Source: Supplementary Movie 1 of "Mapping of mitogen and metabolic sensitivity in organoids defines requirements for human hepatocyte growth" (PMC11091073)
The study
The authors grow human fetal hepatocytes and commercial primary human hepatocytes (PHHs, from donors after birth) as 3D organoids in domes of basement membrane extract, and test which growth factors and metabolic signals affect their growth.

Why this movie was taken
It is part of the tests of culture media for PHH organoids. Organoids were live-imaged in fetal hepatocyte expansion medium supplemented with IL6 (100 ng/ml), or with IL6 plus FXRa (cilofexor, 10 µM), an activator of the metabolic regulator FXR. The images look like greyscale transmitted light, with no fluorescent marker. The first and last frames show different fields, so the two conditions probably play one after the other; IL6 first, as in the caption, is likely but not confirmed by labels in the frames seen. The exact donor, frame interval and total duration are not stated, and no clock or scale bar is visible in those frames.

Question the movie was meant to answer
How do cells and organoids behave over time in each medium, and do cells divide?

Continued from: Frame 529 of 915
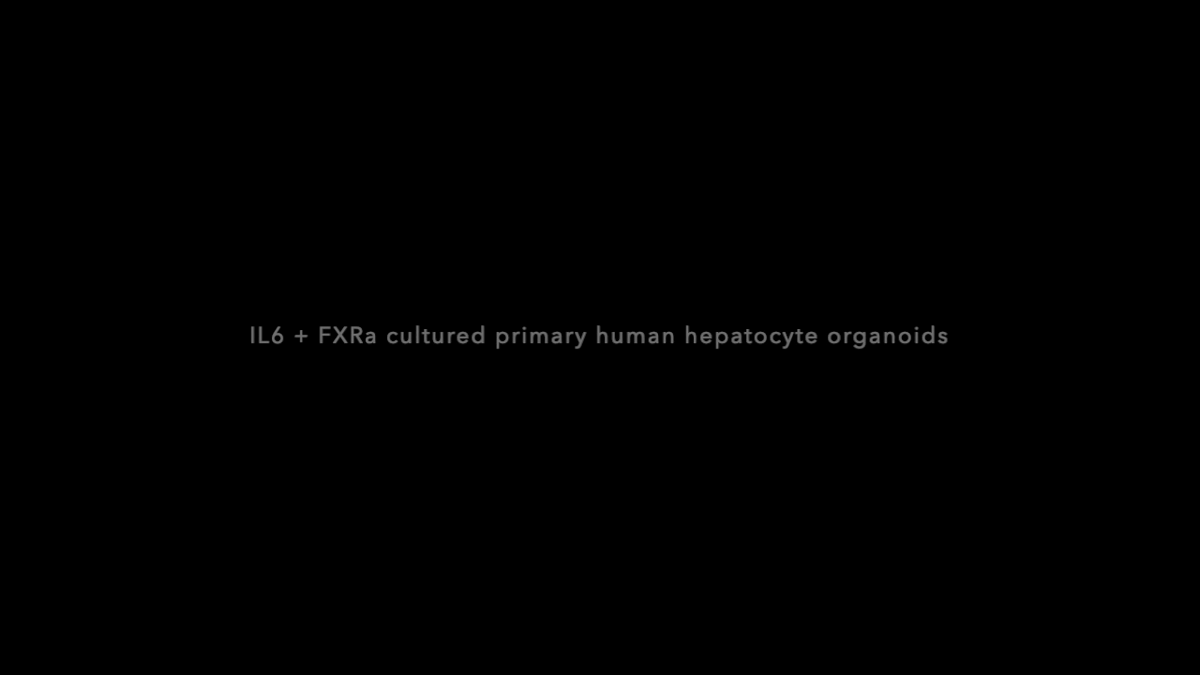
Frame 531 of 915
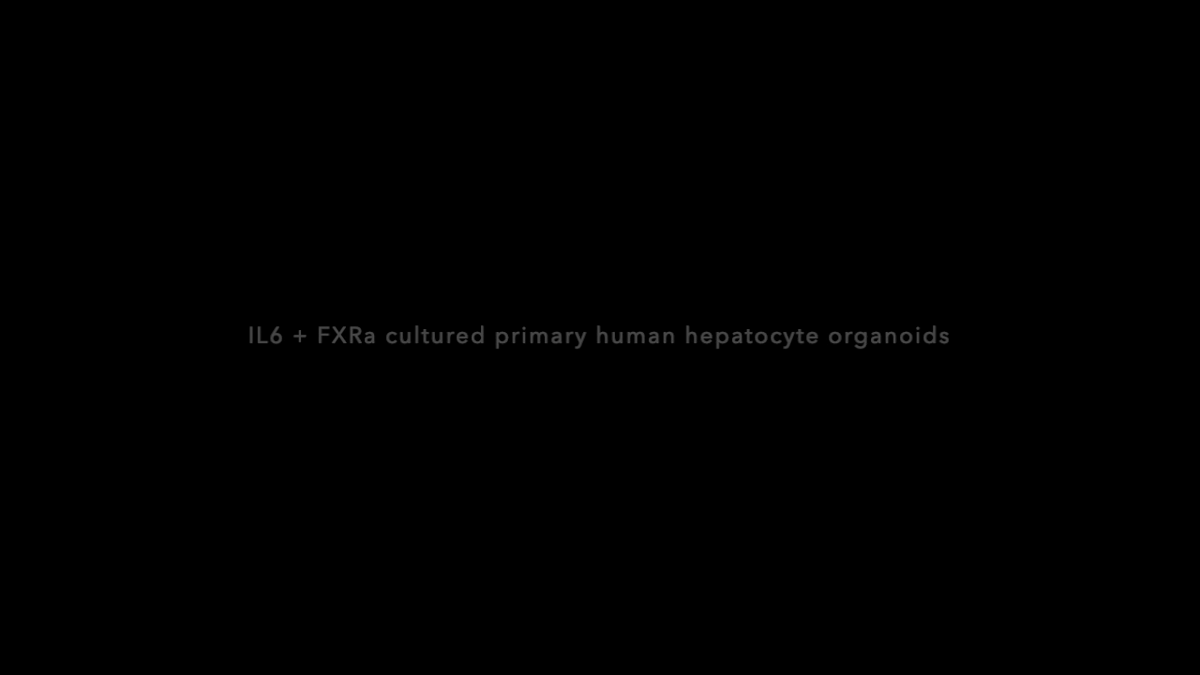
The hepatocytes are still out of view: only the fading title card for IL6 plus FXRa fills this short interval, so it adds no evidence about division, growth or lumen behaviour with cilofexor. The comparison with the first condition stays open until the treated organoids appear.

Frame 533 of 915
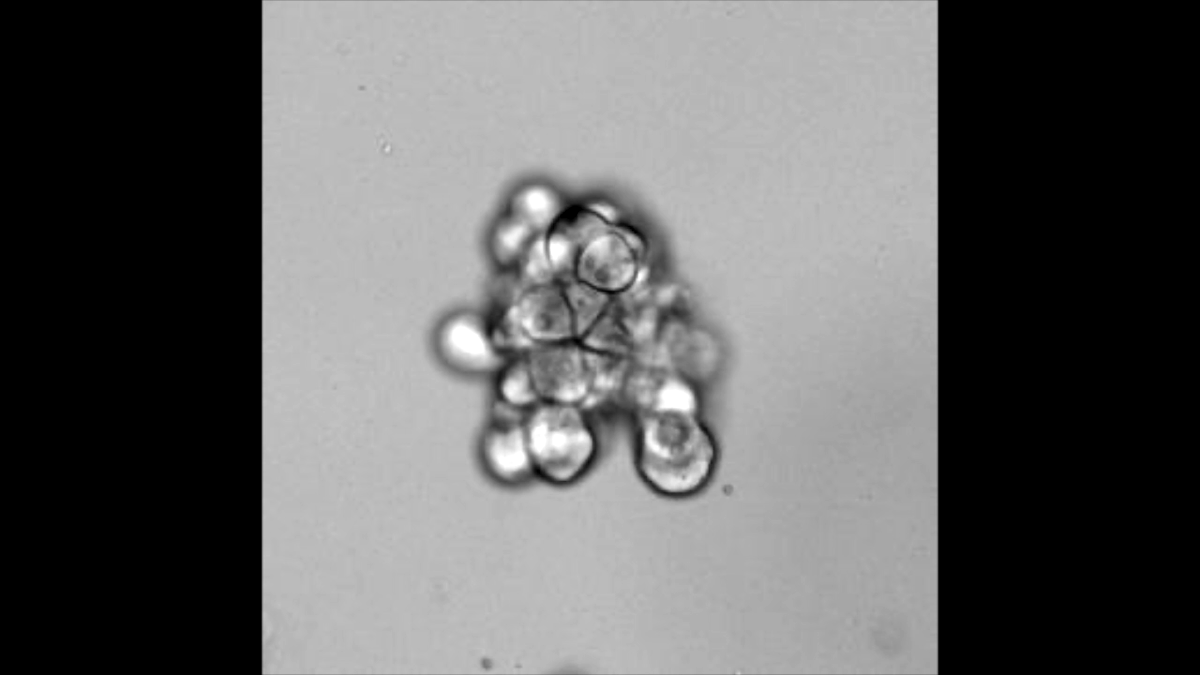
The hepatocytes cultured with IL6 plus cilofexor now appear as a single grape-like organoid of perhaps 15 to 20 visible cells, which becomes the baseline for judging division and growth. Adhesion seems uneven: in the middle, neighbours press together along straight, sharp borders that meet at a common point, as tightly joined epithelial cells do, while many outer cells bulge as separate lobes, with a deep cleft between the lower ones. Cortical tension probably outweighs adhesion at those outer contacts. The brightest lobes, including one protruding at the left flank, may simply lie out of focus; rounding alone could also mean mitosis, recent division or weak attachment.

The cell at the lower-right tip holds a round, darker body, probably its nucleus, though a vacuole or engulfed material is possible. No large lumen like the one under IL6 alone is evident. The lobed form cannot yet be credited to FXR activation, because this is a different organoid with an unknown history.

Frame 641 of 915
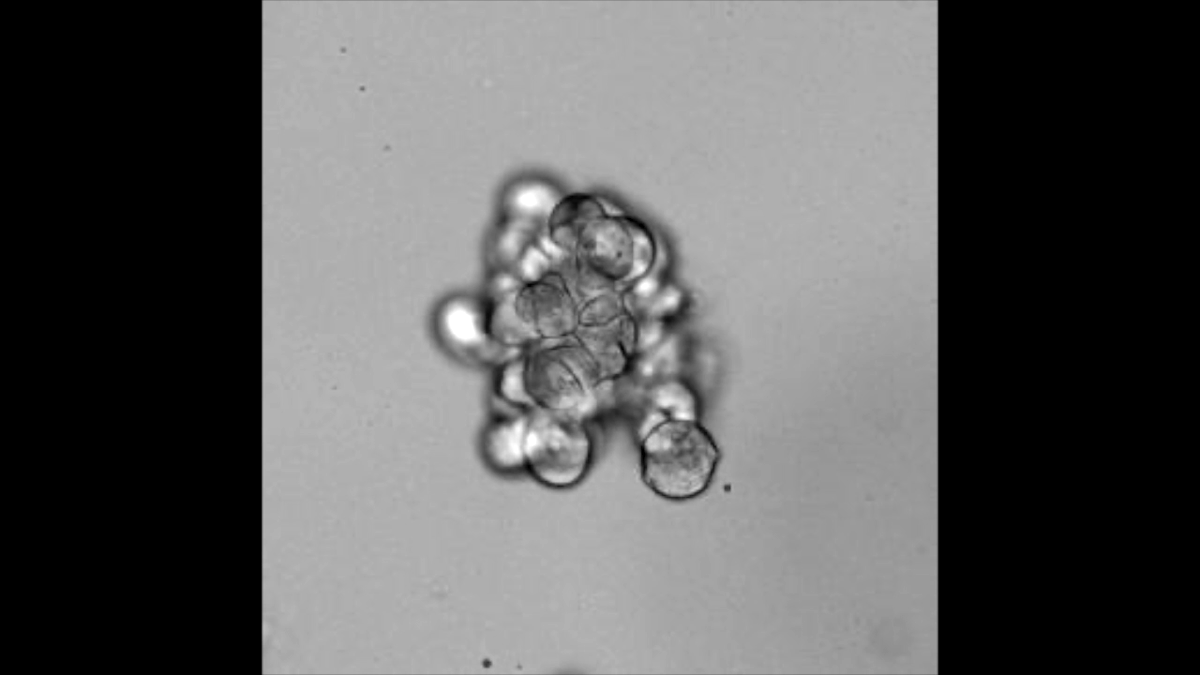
One of the tightly joined cells in the middle very probably divides. On the upper-right side of this group a cell holding a round, nucleus-like body swells into a rounder shape, and the body is lost from view as it does so, as expected if the nuclear envelope breaks down. The authors' added outline starts on this single round cell; in the next recorded image a border cuts partway through it, then it holds two compartments. These separate into a small oval cell and a slender crescent along the flank, and both are still there at the end of the interval. The outlined area changes little (about 15%), so a partition of one cell fits better than a neighbour sliding into focus, although no chromosome plate is visible and the authors' mark guides the eye. The surrounding cells first meet at a common point along straight borders, partly sharpened by an early focus shift; later those borders curve and multiply, so junctions are being remodelled.

In the lower-right tip cell, the round body first looks larger, then shrinks steadily and disappears. My nucleus reading is therefore unlikely; a vacuole emptying or engulfed material being digested fits better, though it could leave focus. The organoid keeps its overall size, so growth is not yet evident.

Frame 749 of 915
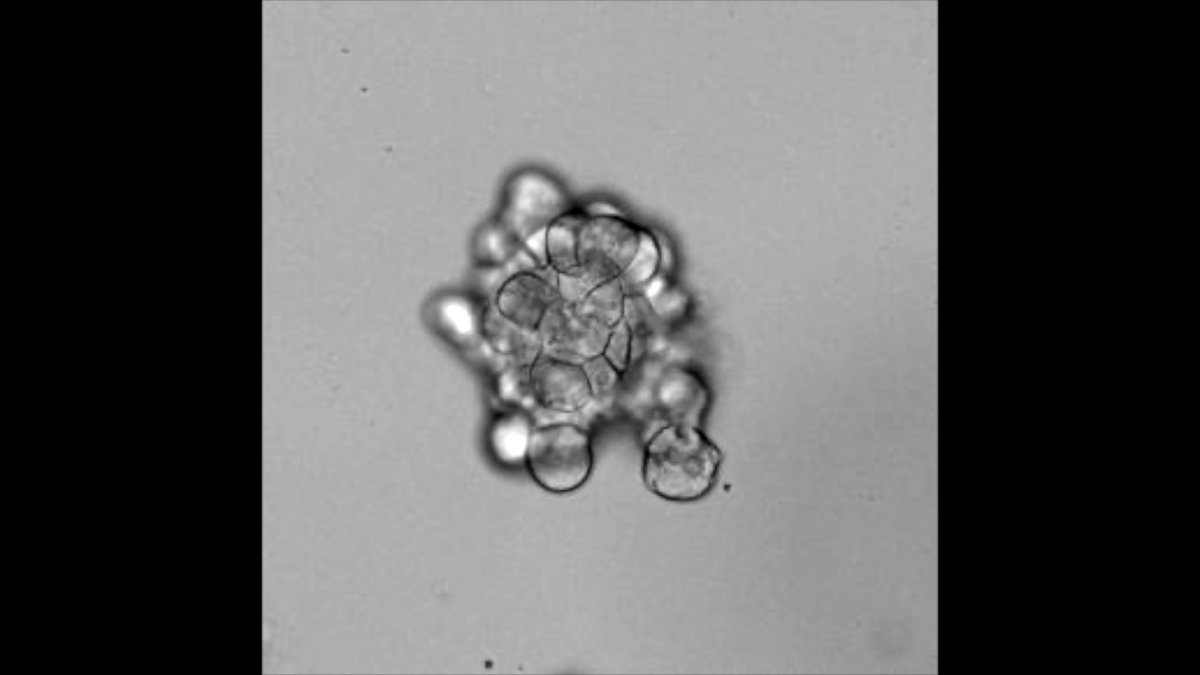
The hepatocytes in the middle show a second probable division, and then the group rearranges around a widening centre. The authors' added outline starts on one four-sided cell beside the lower oval cell; over the next four recorded images it develops a waist that narrows to a neck, like a cleavage furrow, and a border appears at the neck. The outlined area stays nearly constant, as it should if one cell is being split. The lower part later stands as a small polygonal cell with a round, nucleus-like body beside the oval one, while the upper part loses its outline among its neighbours. Actomyosin constriction followed by new daughter contacts would produce this, but the cell did not round up first and no chromosomes are visible, so a squeezed neighbour remains possible. The crescent-shaped cell left by the first probable division persists along the flank.

Meanwhile, the central borders gradually give way to a granular, unevenly bright area, while the upper-left cell rounds and moves outward. This could be an early lumen or an underlying cell entering the focal plane; it has no smooth wall like the cavity under IL6 alone.

In the lower-right tip cell, a round compartment reappears and its upper edge later becomes notched, so my inference from its disappearance, emptying or digestion, was too final. The organoid's projected area rises by only about 3%, so possible divisions have not yet produced clear growth.

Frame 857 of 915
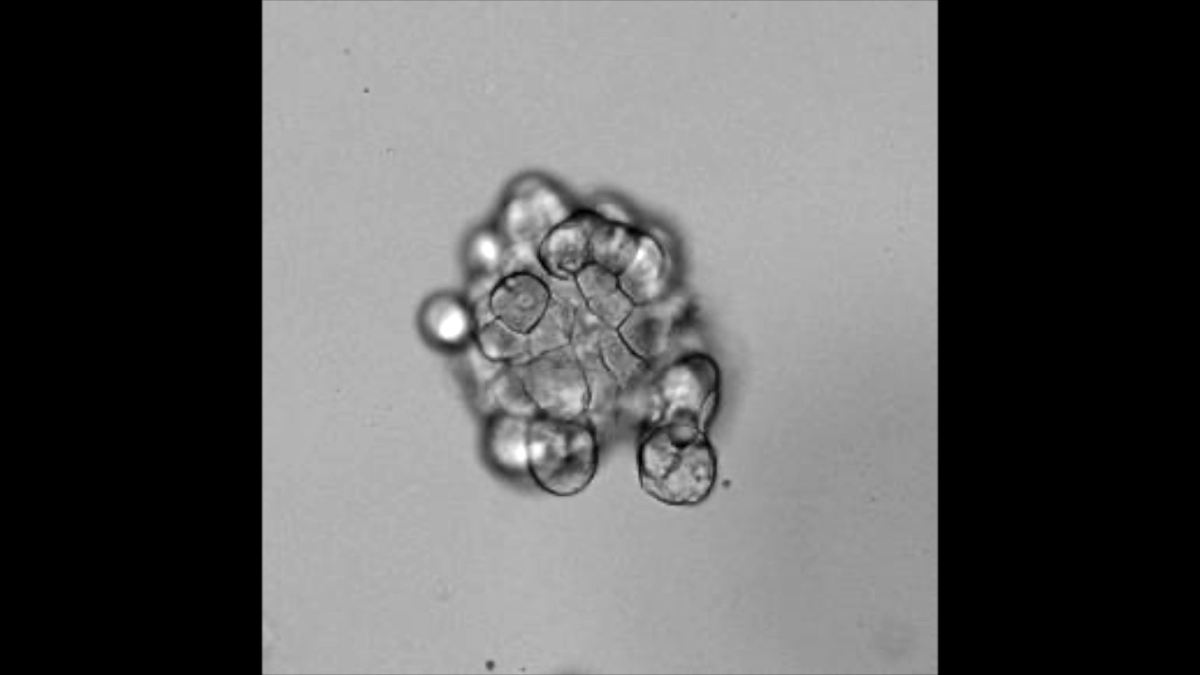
The hepatocytes in the middle show two more possible divisions, both marked by the authors, and their contacts keep being rebuilt. The first mark starts on one polygonal cell in the granular centre; it takes on two lobes, then a slanting border separates them, and that border persists among the narrow polygonal cells that follow. The outlined area grows by about 80% as it does so, so material from a neighbour or another depth probably contributes. The second mark, under the arch of top cells, starts on one round cell and in the next recorded image holds two compartments with a sharp border, as new daughters would have; its area also grows, by about a third. One elongated cell later dominates there. Without visible chromosomes, these are weaker cases than the two before them.

Because cell borders fill the granular centre, my early-lumen suggestion now looks unlikely. The upper-left cell rounds further but ends with a small round body inside, perhaps a nucleus or nucleolus, which would argue against mitotic rounding.

The lower-right tip cell becomes partitioned, and its notch gives way to a round compartment at the contact with its neighbour, possibly a vacuole, bleb or sealed pocket. The organoid now enlarges modestly, by about 6% in projected area, so cells may be adding volume as well as dividing it, although spreading or lobes coming into focus could contribute.

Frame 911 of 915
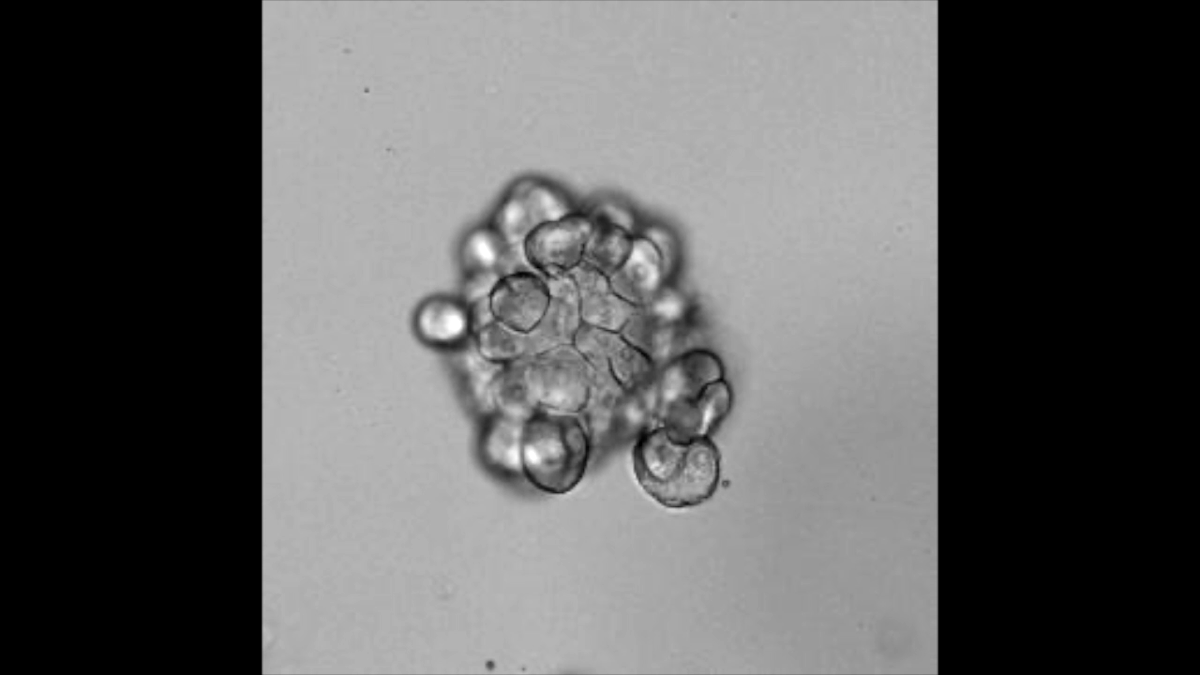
The hepatocytes in the middle keep exchanging neighbours and tightening contacts. The long cell under the arch shortens into a polygon as borders appear across its upper part, and a three-way junction sharpens below it and persists. Local actomyosin contraction and cadherin remodelling would do this, though depth changes may contribute. Small round bodies, possibly nuclei or nucleoli, become clearer in cells to the lower right of this junction, suggesting interphase. The upper-left cell stays round without splitting, further weakening mitotic rounding.

At the lower right, a small oval lobe gradually bulges from the flank, while the body at the tip cell's contact enlarges and presses it into a kidney shape. An adjoining cell or bleb therefore fits better than my vacuole suggestion.

No new division is clear. Projected area rises by about 2% here and by about 14% since the early focus shift, no more than the roughly 15% of the largest organoid under IL6 alone, so enlargement does not separate the conditions. Probable divisions were visible only with IL6 plus cilofexor, but with so few organoids and no chromosome marker, this only hints that FXR activation helps hepatocytes cycle.

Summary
Hepatocytes in these organoids hold together by adhesion while cortical tension, probably actomyosin-driven, reshapes cells and contacts. IL6 signals through gp130 and STAT3, which primes hepatocytes for growth factors in other work; cilofexor adds FXR activation, which changes bile acid and metabolic gene expression. No marker reports either pathway here.

In the first field, named IL6 by its title card (frames 75 to 457), three main organoids rounded, smoothed and became lobed again. The middle one held a probable lumen that became angular by 201, round by 309, collapsed by 417 and reopened by 453. Between about 225 and 365 most of its outer cells turned clockwise together by about 45 degrees past a fixed surface knob. Projected area rose about 15% in the largest organoid and 9% in the middle one.

After the second title card (459 to 531), a different, grape-like organoid appears with IL6 plus cilofexor. From 533 to 857, its tightly joined middle cells repartitioned their contacts, including four author-marked probable or possible divisions. By 911 they formed a mosaic of smaller polygonal cells, while most outer cells stayed rounded; projected area rose about 14% after an early focus shift. Each condition has 64 recorded images, each held for six frames, but the time between them is not stated.

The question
The movie answers partly. In both media the hepatocytes stay cohesive and active. With IL6 they mainly rearrange, turn, and open or close a probable lumen (75 to 453), and I saw no clear division and no author mark. With IL6 plus cilofexor, four outlines each start on one cell and end on two (611 to 629, 647 to 671, 761 to 779, 809 to 821). The first two are strongest: the first cell rounds and is cut by a new border, the second narrows at a waist, and their outlined areas stay nearly constant. The last two gain area, so a neighbour or another depth may contribute. Chromosomes are not visible, and the marks guided my reading. Enlargement is modest and similar in both media, so growth does not separate them here. One treated organoid, of different starting form and in one focal plane, cannot show that FXR activation caused the difference. The paper's second movie shows an IL6 plus FXRa line at passage 3 with large hollow organoids, which fits expansion in this medium, but it has no IL6-alone comparison. In other work FXR agonists aided liver regeneration in injured mice but had little effect on proliferation of cultured mouse hepatocytes (PMC4700422), so context may matter.

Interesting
1. The cavity collapses and reopens (387 to 453) while the organoid keeps its outer size and its outer cells have stopped turning; the lower-left organoid's compartment also shrinks and returns. This could be a bile canaliculus-like lumen contracting and refilling, as canaliculi do through myosin in cultured human hepatocytes (PMC4867683). I am moderately confident it is a lumen, less so of the mechanism. Test with ZO-1 and BSEP or MRP2 staining, a fluorescent bile acid, 3D imaging and myosin inhibition.

2. The ring of cells turns past a fixed knob and then stops (225 to 365). The turning is clear; collective crawling on the matrix is a guess. Test with nuclear tracking in 3D and integrin or actin inhibition.

3. The probable divisions lie among tightly joined middle cells, while rounded outer cells such as the upper-left one do not split (533 to 911). Cell contact or tension might favour cycling. Confidence is low, because middle borders are easiest to see and the marks direct attention there. Test with H2B and membrane reporters in 3D, and EdU mapped by position.

4. The lower-right tip cell loses and regains a round compartment, then becomes kidney-shaped against a neighbouring body (641 to 911). This could be a pressing cell, a bleb or attempted engulfment. The indentation is clear; its cause is uncertain. Test with mosaic membrane labels, lysosome dye and a death marker.

